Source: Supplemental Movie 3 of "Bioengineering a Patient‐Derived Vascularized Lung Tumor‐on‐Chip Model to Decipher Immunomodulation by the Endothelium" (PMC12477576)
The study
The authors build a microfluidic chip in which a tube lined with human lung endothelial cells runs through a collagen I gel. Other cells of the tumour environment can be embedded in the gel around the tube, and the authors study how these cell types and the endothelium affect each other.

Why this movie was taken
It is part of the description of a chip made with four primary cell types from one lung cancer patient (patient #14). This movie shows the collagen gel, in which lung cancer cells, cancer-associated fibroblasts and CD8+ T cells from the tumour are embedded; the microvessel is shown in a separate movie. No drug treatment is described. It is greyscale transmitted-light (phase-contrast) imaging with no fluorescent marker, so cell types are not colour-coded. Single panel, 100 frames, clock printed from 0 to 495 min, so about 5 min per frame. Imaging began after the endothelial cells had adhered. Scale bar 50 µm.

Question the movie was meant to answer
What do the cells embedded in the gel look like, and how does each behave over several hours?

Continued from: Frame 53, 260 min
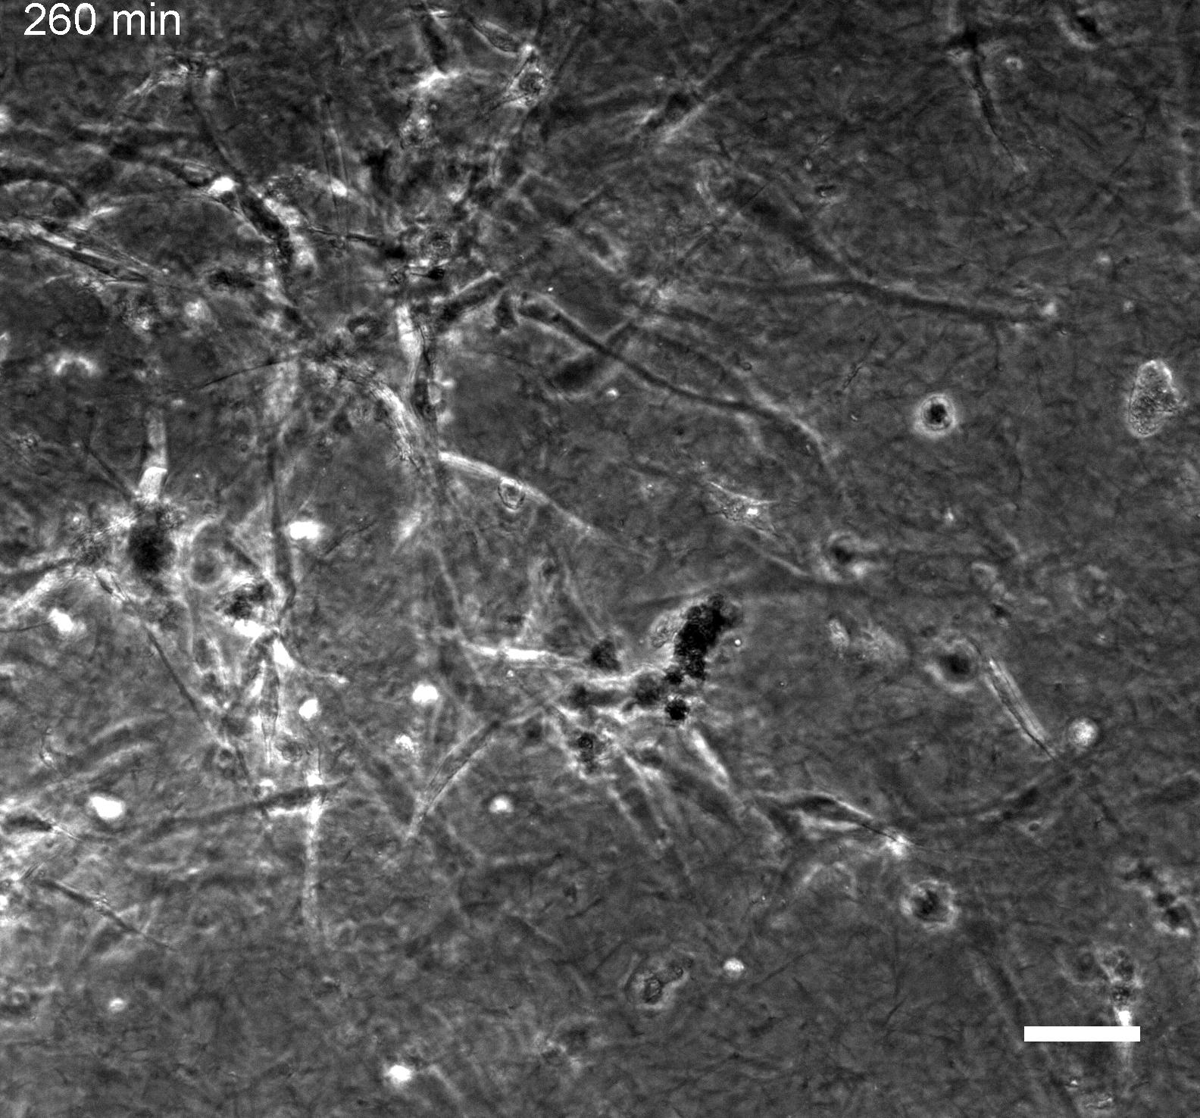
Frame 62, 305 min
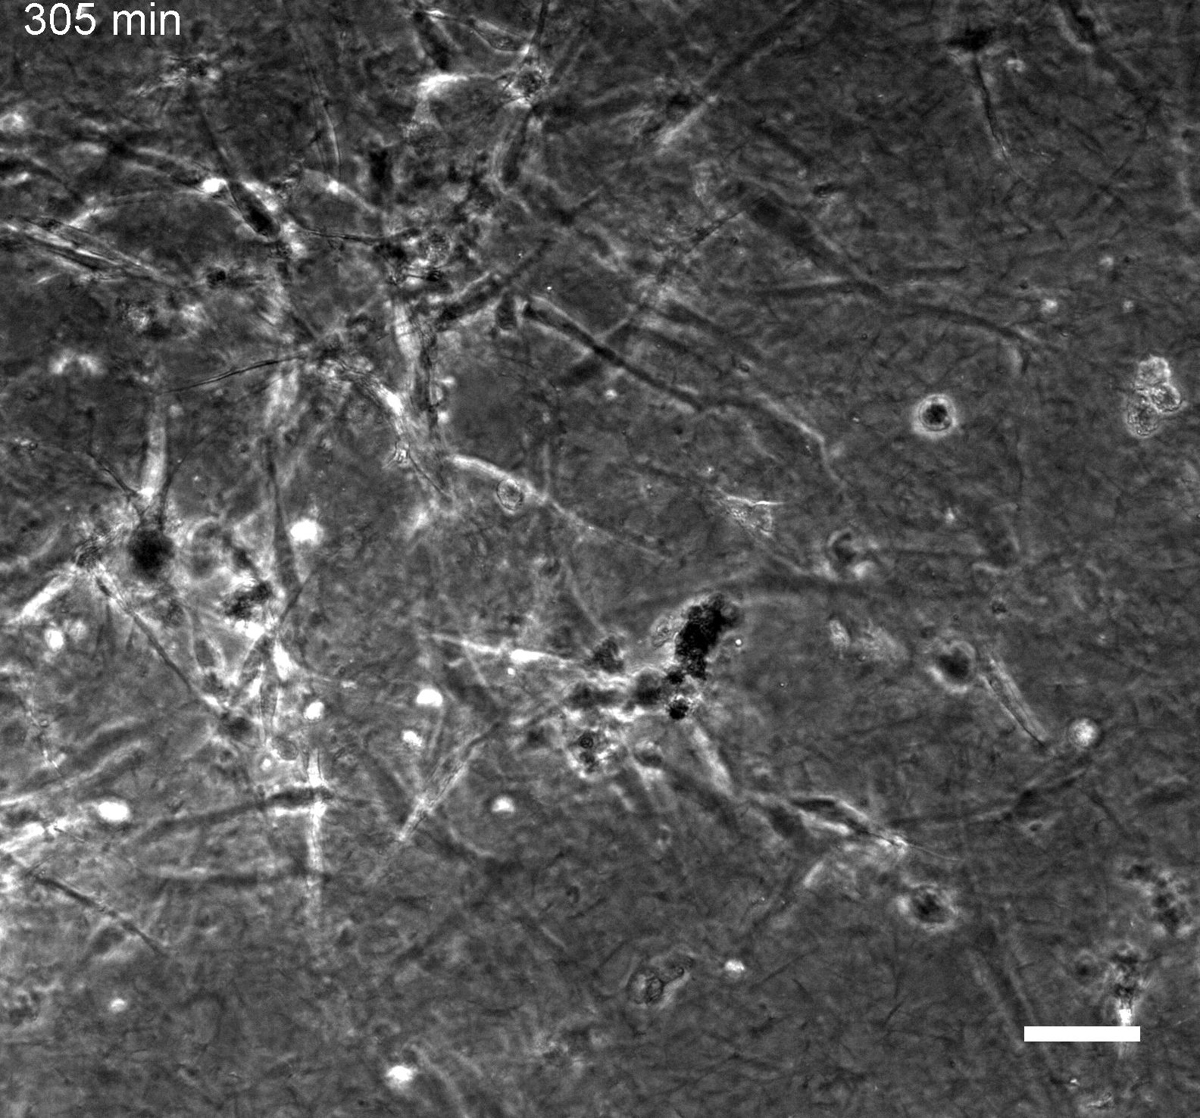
The CAFs keep repositioning protrusions around anchored bodies, while the probable cancer cell at the margin changes shape more sharply. Its granular outline becomes three rounded lobes from about 285 min without leaving its site. Cortical contraction or blebbing, division, or loosening of a small cell cluster could explain this; if the lobes smooth out again, contraction or blebbing becomes more likely, and if they break apart, death does.

Right of the dense network, the CAF that had lost contrast becomes slender, then shorter with several fine points. This repeated reshaping makes early damage less likely than active re-spreading. The upper long spindle's tip forks and bends downward, and a faint strand below it may be a new link or a focus change. A second process becomes distinct beyond the point where it crosses that spindle, rather suddenly at about 280 min, so focus may contribute. Below the dark clump, the arc cell sends a thin tip about 20 µm farther, probably actin-driven probing, and its downward process darkens again, so the earlier fading was not a lasting loss.

Most compact bright bodies stay in place. The overlapping pair beneath the dark-centred node separates and one shifts by about 8 µm, a local jostle that neighbouring CAFs could cause by pulling on the gel, not sustained crawling.

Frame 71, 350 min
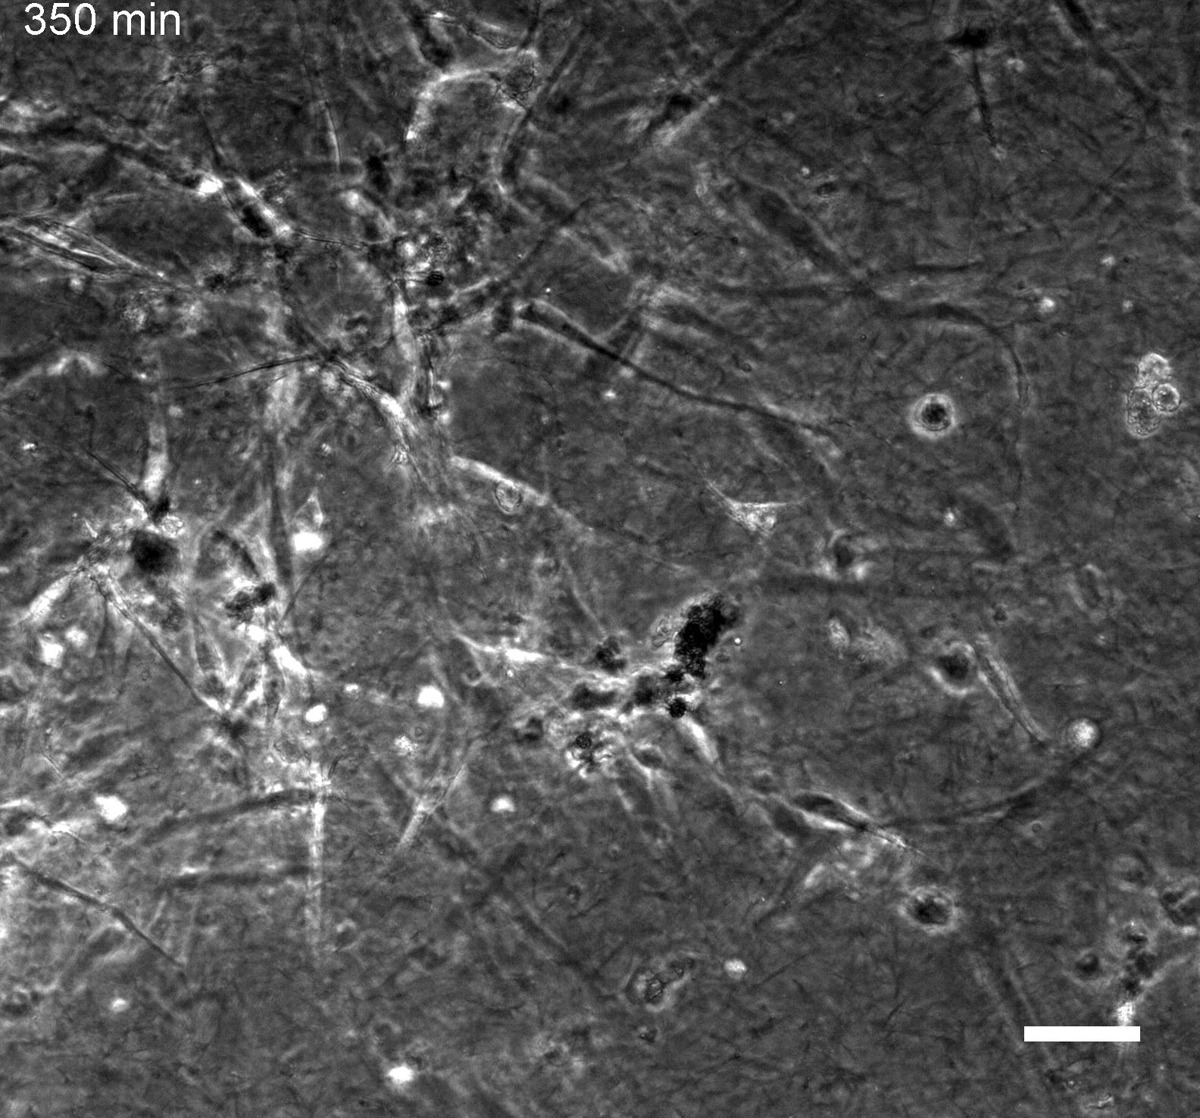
The compact bright body beside the dark-centred CAF node resumes its activity. Its pointed, loop-like projection, seen earlier and nearly gone around 300 min, is back by 320 min and reaches nearly 20 µm by 350 min, while the body stays anchored. A viable, polarising cell, perhaps an arrested T cell, would do this repeatedly, so calling all these bodies inert looks too broad; a thin neighbouring cell is still possible. A small body left of the dark clump, compact for a short time at about 280–305 min, returns to the granular look it had at the start. Such a reversible change fits a turn or focus shift better than fragmentation.

The CAFs keep trading extension and release. The one below the central node starts to pull its rear forward by about 6 µm, with its leading end still out past the small round body. The upper long spindle's bent tip becomes continuous from about 330 min with the strand running down from it, which strengthens the reading of a new link. The repeatedly reshaping CAF regathers into a compact triangle with drawn-out points, and the arc cell withdraws its recent tip by more than 10 µm.

The probable cancer cell keeps its lobes, one now a distinct round profile. Such persistence argues against brief blebbing and favours a loosening cluster or early death.

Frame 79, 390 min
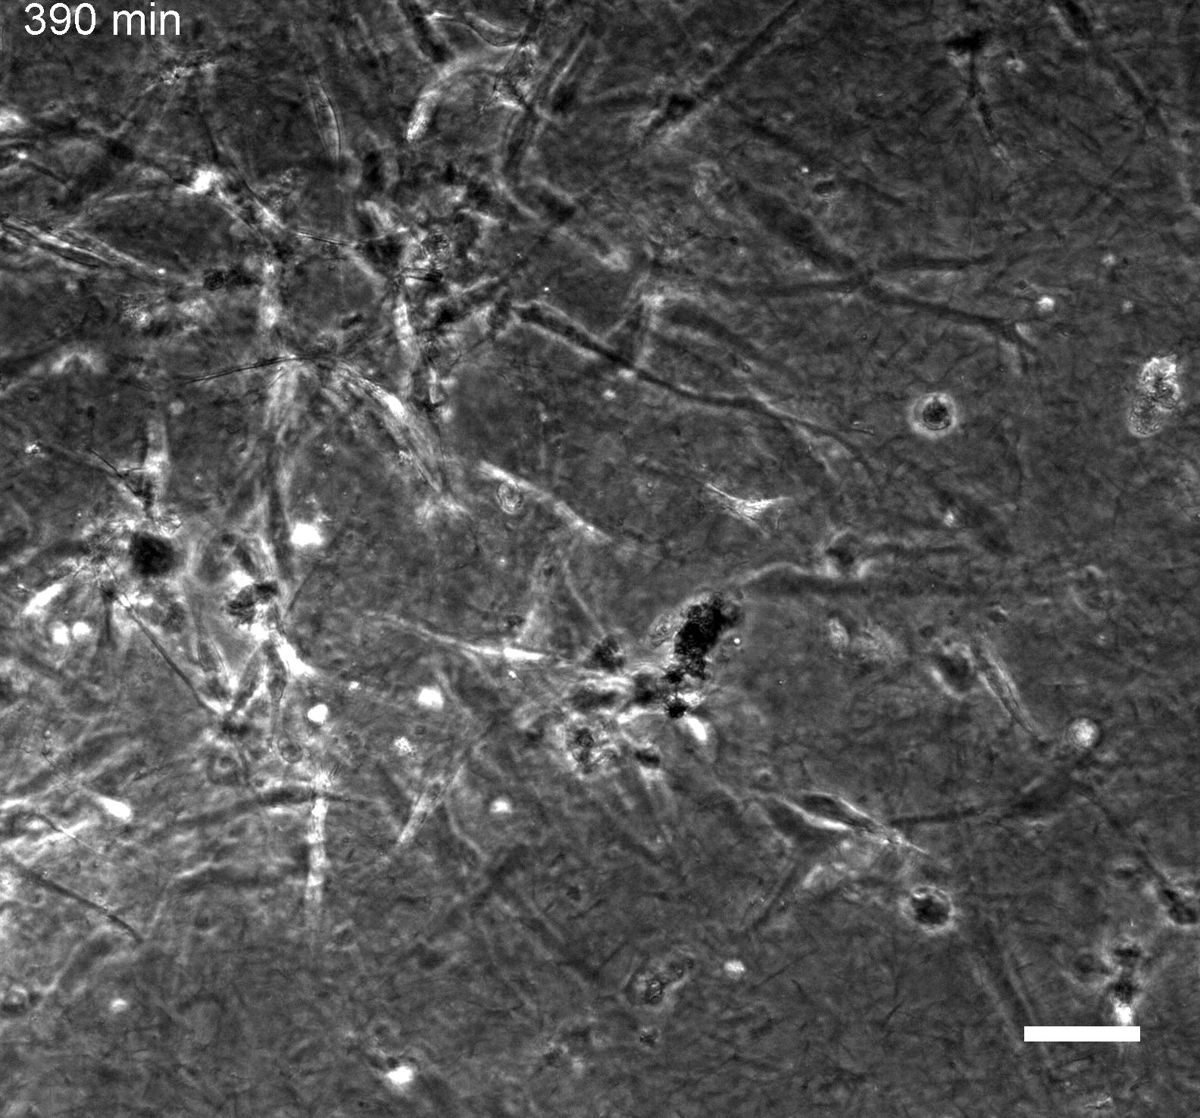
The CAFs keep exchanging extension for release, with one strong advance: beside the dark clump, a CAF sends its thin process about 40 µm into the open gel toward the dense network. Below that network's central node, the other CAF's rear end draws farther away, by up to 10 µm, as its thick part shifts forward, so it is stepping along the collagen. The upper long spindle loses the strand below its bent tip and ends in a short fork, so that apparent link was temporary, or the strand slipped out of focus. The repeatedly reshaping CAF thins into drawn-out points again.

The probable cancer cell's lobes merge into one irregular, elongated granular mass. This weakens my loosening-cluster reading; slow, reversible cortical contraction now fits better, though dying-cell collapse remains possible.

The projection beside the compact bright body fades again after about an hour, without that body travelling. If the two were connected, the cell probed without crawling. A larger compact body at the edge of the network, well below the dark-centred node, tapers into a teardrop with a drawn-out tail by 390 min. Debris would not do this, so it is probably a live cell polarising; it has not yet left its place.

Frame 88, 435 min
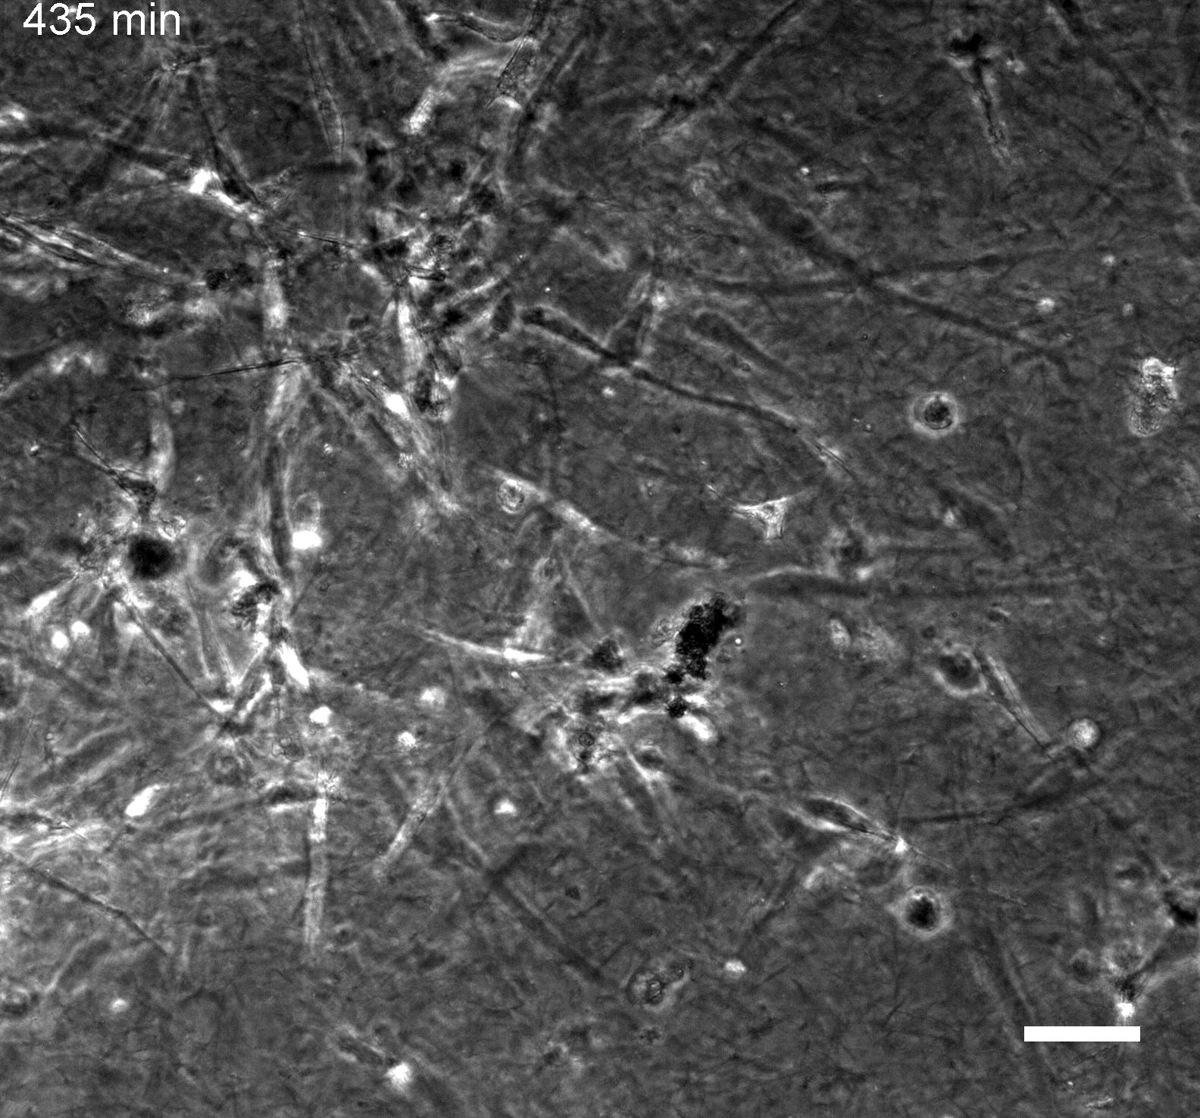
The CAFs keep trading grip for release, and one is now making a directional move. Below the dense network's central node, the CAF that has been stepping forward brings its rear up by almost 10 µm more, its fastest stretch so far. Its thin leading process, faintly out past the small round body already, gains roughly 20 µm toward the region above the dark clump late in the interval. Front extension with rear release fits polarised advance along collagen, though the late brightening of the strand may be partly focus. The process that had advanced beside the clump withdraws by about 20 µm, while the upper spindle's fork resolves into one longer tip. The repeatedly reshaping CAF regathers into a three-pointed body.

Two compact bodies now look alive. The one beside the dark-centred node regains its loop-like projection by 410 min. The teardrop body at the network's edge swaps its tail for a new arm on another side between 395 and 405 min, stretches to about 20 µm and shifts some 11 µm. That repolarisation would suit a T cell, but at about 0.3 µm per minute it is slow, so its type remains uncertain. A third body, left of the dark clump, loses its sharp refractile core from about 400 min while its neighbours do not, perhaps from spreading, death or a small rise in the gel.

The lobed, probable cancer cell keeps its merged granular form in place.

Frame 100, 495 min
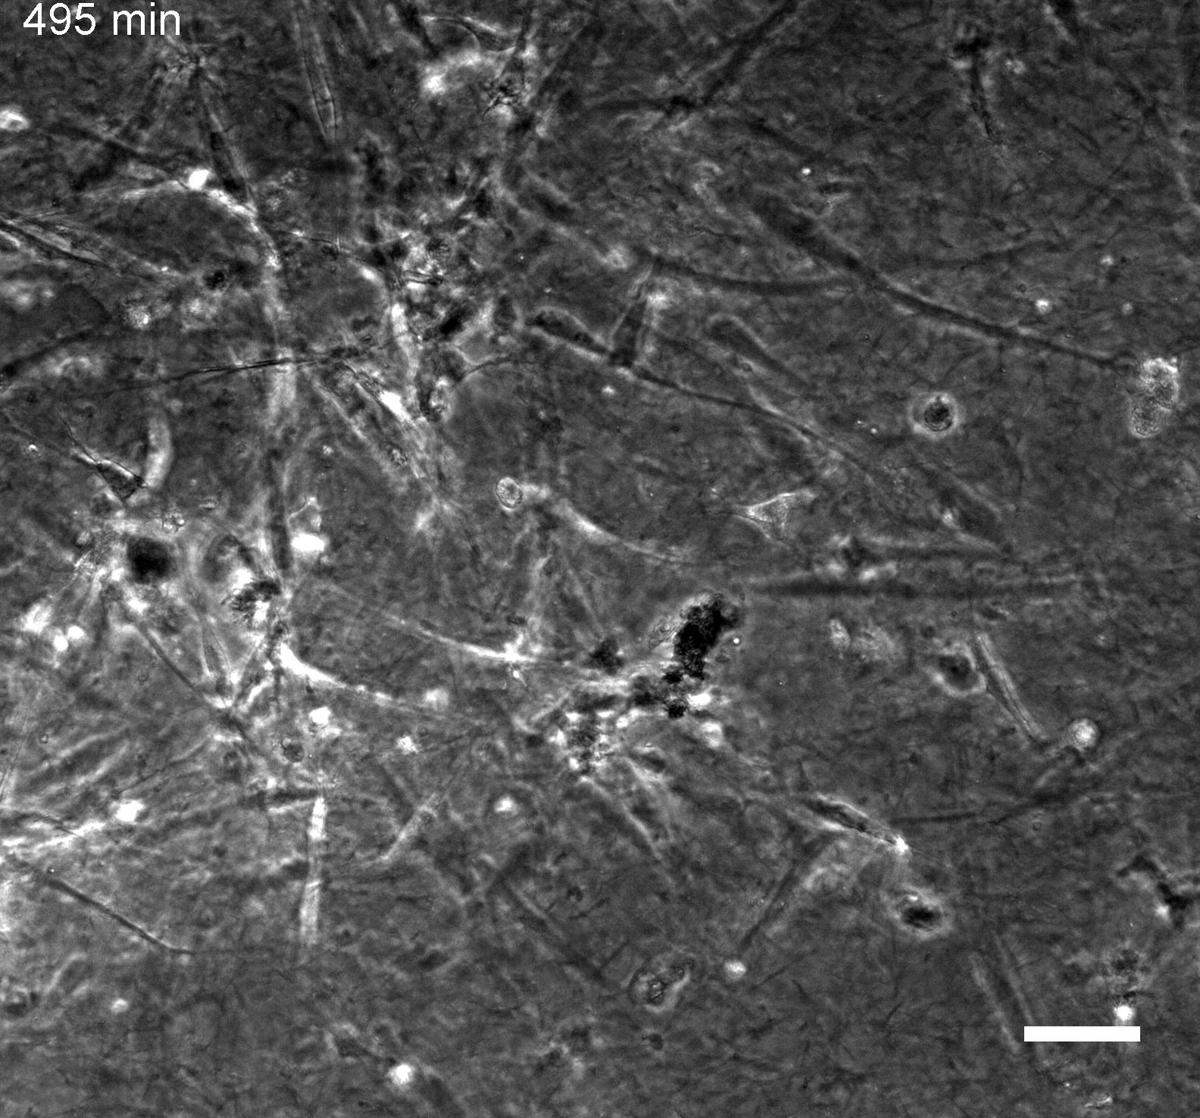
The CAFs end the movie still extending and releasing processes, and the open gel shows no measurable bulk compaction. From the node near the dark-centred one, a blunt process lengthens by roughly 40 µm, much of it by 445 min, and persists toward the compact body that had lost its sharp core. Part of that fast gain may be a focus change. The process beside the dark clump reaches back toward the network by a further 40 µm or so. The advancing CAF below the central node shortens its leading end at about 450 min but has nearly regained its reach by 480–495 min, with its rear now clear of the node, so this move was kept. Farther out, the upper long spindle extends about 30 µm until its tip lies against the probable cancer cell; whether they truly touch is uncertain.

The repeatedly reshaping CAF stretches into a slender form, meets the tip of the other, lower long spindle at about 455–475 min, then is three-pointed again by 495 min. This supports viable, reversible contractility.

The loop-like projection changes shape but remains while its compact body stays anchored, fitting probing without crawling. The body that had repolarised at the network's edge shortens and slips back by about 6 µm. No embedded cell identified here as a probable T cell has shown sustained migration, though phase contrast alone cannot confirm its identity.

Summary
CAFs are the engine of this gel. They hold collagen at a few persistent nodes while their free processes probe, grip and let go, probably through actin protrusion, integrin turnover and actomyosin pulling. They had already spread into a network at 0 min. Right of the dense region, one spindle shortened from about 65 to 35 µm by 210 min, lost contrast by 260 min, was drawn into points at 390 min and was three-pointed at 495 min.

Most CAFs kept their sites, but one migrated. The CAF rooted below the central node at 0 min reached past a small round body by 260 min, pulled its rear forward mainly between 305 and 450 min, and lay clear of the node by 495 min, its rear some 30–40 µm forward. Another spindle's tip gained roughly 80 µm and ended against a probable cancer cell. That granular cell became teardrop-shaped (160 min), blunt (260 min), lobed (from about 285 min) and merged (390 min) without moving away. Most compact bodies stayed within a few micrometres of their sites, and the open gel showed no measurable bulk compaction, so this pulling stayed local.

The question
The movie answers partly. It shows CAF-like cells clearly: long, networked spindles that cycle between extension and retraction over hours, with an occasional net advance (0, 160, 260, 390 and 495 min). Fibroblasts in other collagen gels generate force by such on-the-spot protrusion and retraction (PMC2764386). Probable cancer cells are larger, rounded or granular, and stay in place; the one at the margin changes shape without invading (0, 160, 390 and 495 min). T-cell behaviour is not resolved. No compact body crawled in a sustained way, but two look alive: one beside the dark-centred node repeatedly carried a projection (about 130–250, 320–370 and from 410 min), and one at the network's edge grew a tail, swapped it for another arm and shifted about 11 µm (390–435 min). These may be arrested T cells; others may be dying cells or debris. Without markers all identities rest on shape, and single-plane imaging can mimic some extensions.

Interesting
1. A CAF process advanced toward the probable cancer cell and lay against it by 495 min. This could be attraction, guidance by aligned collagen, or chance. Elsewhere, cancer cells including lung lines bind fibroblasts, and in collagen pancreatic cancer cells travel along fibroblast protrusions (PMC6342997), so contact could matter, but this cell had not moved. I am fairly sure of the advance, but unsure of contact or cause. Labelled cells with 3D and collagen reflection imaging, plus counts of process directions around many cancer cells, would test it.

2. A short cell beyond the arc below the dark clump was round by about 95 min, still round at 455 min and more oval at 495 min, with no visible division. In HeLa cells mitosis takes about an hour (PMC3180452), so prolonged detachment, mitotic arrest or slow death fits better. Brief small points at its edge (about 185 and 485 min) lean toward a live, detached cell. I am moderately sure. Chromatin and caspase reporters would separate these.

3. Dark material persists where CAF processes converge. It might be inhaled carbon pigment, perhaps inside carried-over macrophages, with CAFs using it as an anchor. This is speculative. CD68 staining, bleach-resistance of the pigment and traction mapping would test it.

